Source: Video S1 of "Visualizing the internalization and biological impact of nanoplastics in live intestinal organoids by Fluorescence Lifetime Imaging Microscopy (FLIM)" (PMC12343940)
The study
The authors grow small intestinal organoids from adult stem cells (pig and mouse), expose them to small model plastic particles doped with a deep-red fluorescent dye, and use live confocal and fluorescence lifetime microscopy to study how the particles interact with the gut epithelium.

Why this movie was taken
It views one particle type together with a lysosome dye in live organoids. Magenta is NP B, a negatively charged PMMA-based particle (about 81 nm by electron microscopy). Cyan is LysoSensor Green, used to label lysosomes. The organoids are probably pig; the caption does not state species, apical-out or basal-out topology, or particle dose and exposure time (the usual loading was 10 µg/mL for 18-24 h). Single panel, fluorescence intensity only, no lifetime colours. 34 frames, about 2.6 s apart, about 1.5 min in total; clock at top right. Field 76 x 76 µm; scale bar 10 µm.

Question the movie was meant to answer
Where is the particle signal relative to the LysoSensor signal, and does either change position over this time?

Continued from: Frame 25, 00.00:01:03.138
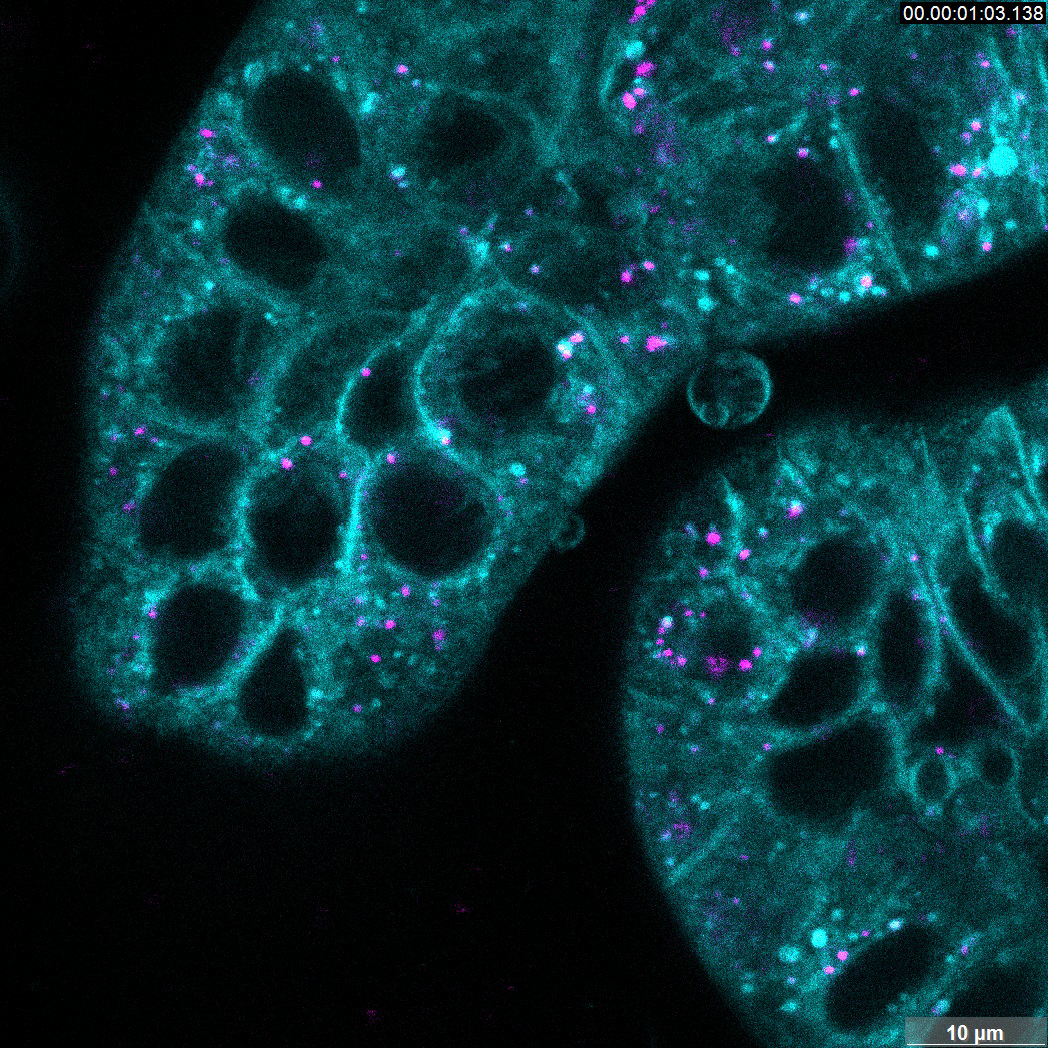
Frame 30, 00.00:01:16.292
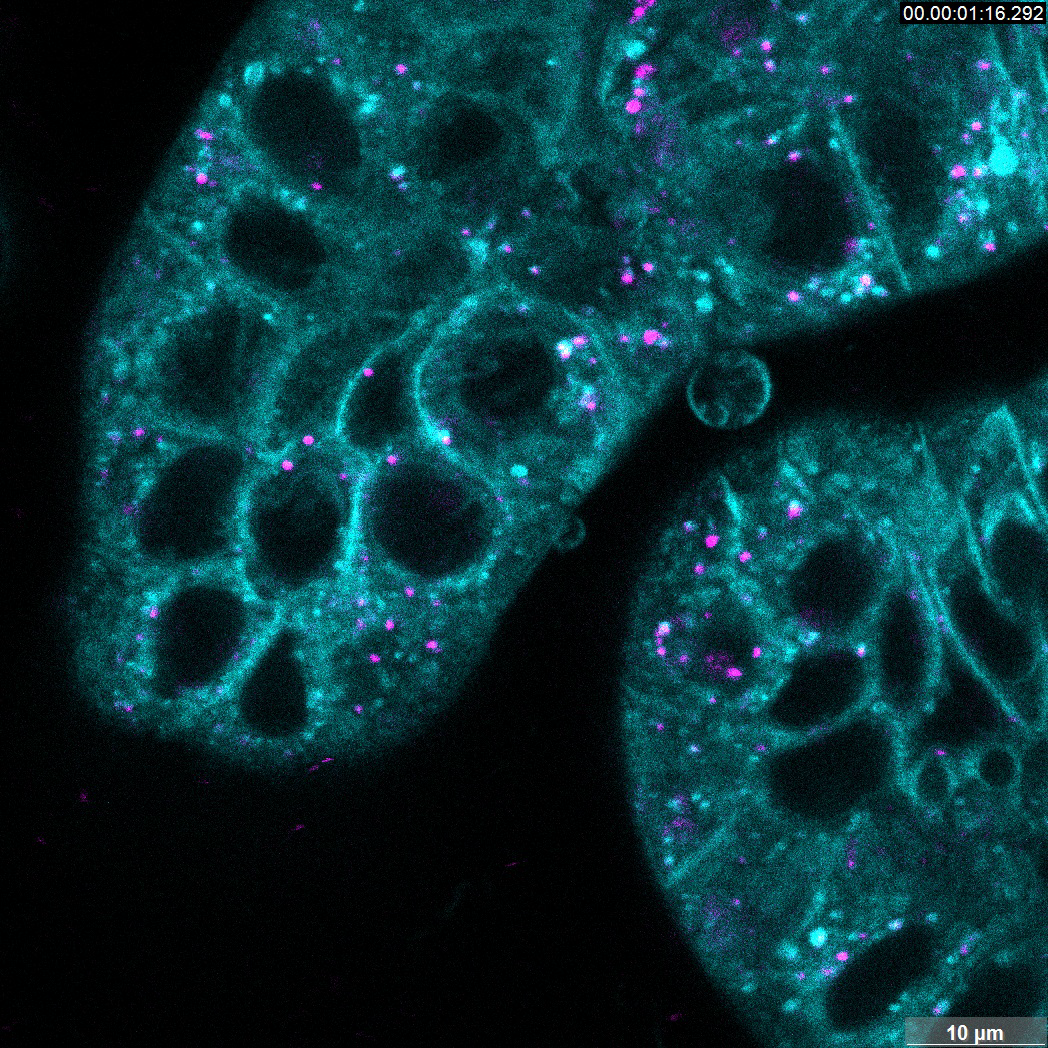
The cells keep most NP B in place, but one small NP B spot begins to travel inside the large rounded cell profile. It appears faintly at about 66 s, between two groups of NP B and LysoSensor-bright vesicles, and moves about 1 µm toward one group in 10 s. Its pauses and steps in one general direction suggest a vesicle carried by a motor, though chance movement is possible, and it probably entered from above or below the plane. In that group, an NP B spot stays offset from its LysoSensor-bright neighbour by about half a micrometre, so persistent closeness need not mean shared contents.

The re-compacted site beside the sphere keeps its dense spot for the whole 13 s, with no matching rise in LysoSensor. A momentary focus flicker is therefore a poorer explanation, although a lasting vertical shift remains possible.

In the second lobe, the round NP B spot stays about 2 µm from the grainy patch until 71 s, then moves back to about 1.3 µm within 5 s, as the patch starts to dim. The earlier widening was thus part of a back-and-forth movement, with no fusion shown. Free NP B streaks pass near the first lobe's tip, without visible attachment or uptake.

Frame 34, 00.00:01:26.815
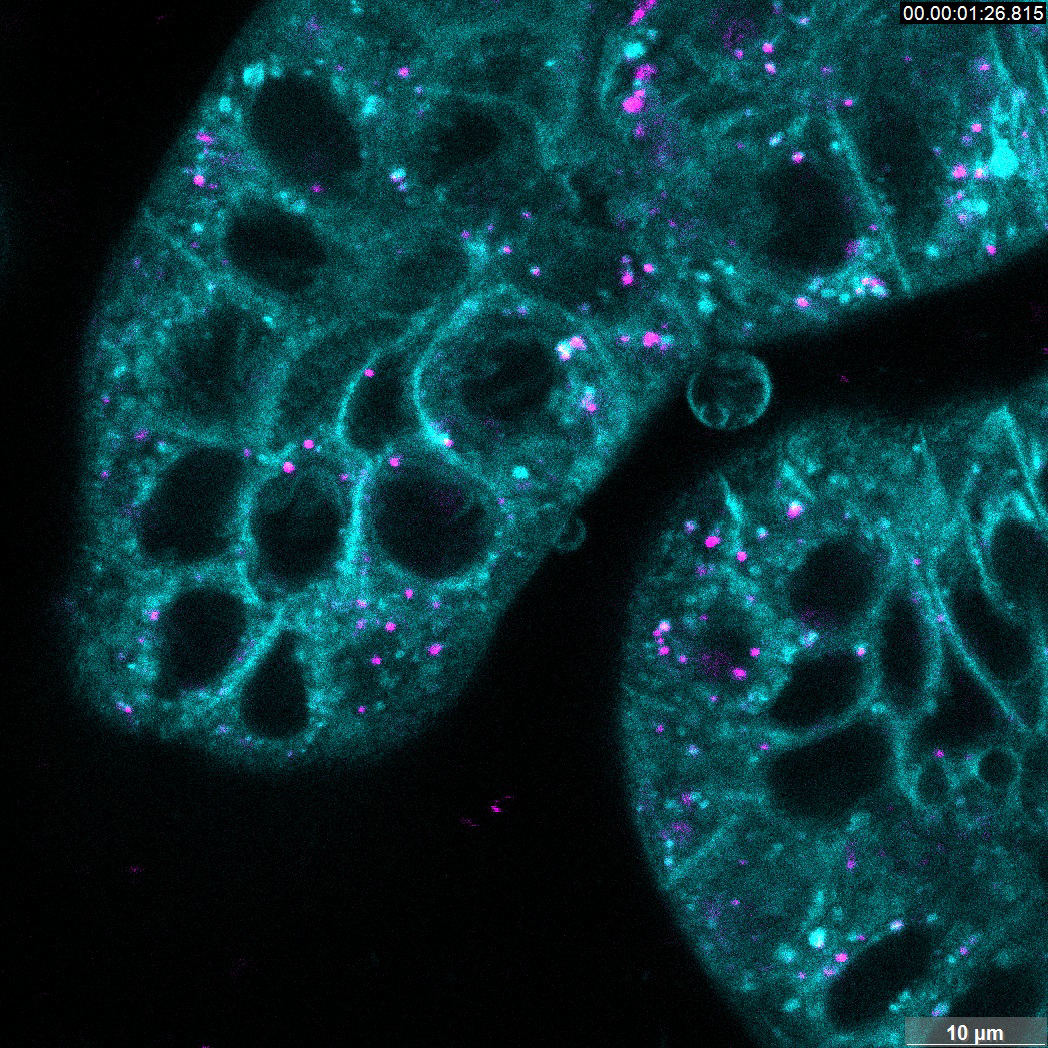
The cells end the recording with most NP B still confined beside the same nuclei and borders, but the moving spot inside the large rounded cell profile reaches its neighbours. It covers a further 1 µm or more and by about 84 s merges optically with an NP B spot that overlaps LysoSensor. The merged spot is larger and holds more NP B signal than before. This could be docking or fusion of a particle-carrying vesicle with a partly acidic one, but contact within the blur would look the same. Averaged over about 18 s, its speed of roughly 0.1 µm/s fits slow, interrupted transport better than the local jostling of other spots.

In the second lobe, the gap between the grainy patch and its round neighbour widens slightly again, from about 1.3 to 1.7 µm, and the patch becomes fainter still. This repeats the earlier to-and-fro, as expected of separate, perhaps tethered compartments. The site beside the sphere stays compact.

Near the first lobe's cleft-facing edge, an NP B spot overlapping a LysoSensor-bright vesicle becomes a short cluster alongside it, again suggesting close neighbours. Faint NP B haze over two dark nuclei is probably out-of-focus light, not nuclear entry. Free NP B still streaks through the medium without visible uptake.

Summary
Cells are known to take up particles of this size into endosomes; in human lung lines, similar-sized polystyrene particles end up mainly in lysosomes (PMC9824409). Here, most NP B was already inside or against the gut cells at 0 s, as confined spots near nuclei and cell borders. Over 87 s these mostly jostled locally, with a median net shift near 0.3 µm, probably in vesicles held by cytoskeleton and crowded cytoplasm. Free NP B in the medium and cleft instead appeared as streaks in new places, as expected of diffusion.

A few sites were more dynamic. Beside the sphere, a compact NP B cluster spread into a grainy patch just before 29 s, was faintest until about 39 s, gathered again from 42 s, and was compact from 63 s to the end. In the second lobe, a round spot and a grainy patch moved apart and together without merging. Two single NP B spots travelled 1–2 µm and came to overlap LysoSensor-positive vesicles, by 29 s in the second lobe and by 84 s in the first. These may be docking or fusion, but one plane cannot show it. I saw no uptake.

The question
The movie answers it partly. NP B lies mainly in discrete cellular spots. About one in five sits within 0.25 µm of a local LysoSensor peak, against about 4% when spots are displaced by 2 µm, and this fraction is similar at 0, 42 and 87 s. So NP B is associated with acidic vesicles more than by chance, yet most spots lie off their peaks. Some close pairs, notably within the large rounded cell profile, persist to 87 s, but one stays offset by about 0.5 µm for much of the recording. LysoSensor also stains cytoplasm and boundaries, so shared lumens are not proven.

Position is clearer: the 0 and 87 s frames show most NP B and bright LysoSensor vesicles in nearly the same places. The exceptions are the compact–dispersed–compact NP B beside the sphere (21, 42 and 63 s) and the two spots that moved onto LysoSensor-positive vesicles.

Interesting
1. An NP B spot appeared inside the rounded cell profile at about 66 s, moved roughly 2 µm, and joined an NP B spot overlapping LysoSensor by about 84 s. It is the best candidate here for transport toward an acidic compartment. The approach is clear, fusion is not. Fast z-stacks with Rab7 or LAMP1, with and without nocodazole, would test this.

2. The NP B site beside the sphere dispersed and re-compacted within about 35 s. Vesicles may have regrouped, or particles may have moved inside one endosome. The change is clear, its cause uncertain, and vertical movement is unresolved. The same z-stacks with Rab5 would help.

3. In the second lobe, a dark profile emerged gradually from about 25 s beside an existing ring, reached about 1.5 µm by 42 s and about 2 µm by 63 s, then stayed, with a rim about 3 µm across. It could be a swelling vacuole or macropinosome, or a structure drifting into the plane. Volume imaging with a membrane dye and fluid-phase dextran would separate these.

4. A small rounded protrusion on the first lobe's cleft-facing edge accompanies the larger sphere; neither holds evident NP B. They may be blebs or shed fragments. The study's particle-free basal-out control, imaged with other dyes, also has rounded bodies at its outer edge, so particles need not be the cause. Matched controls with annexin V would help.

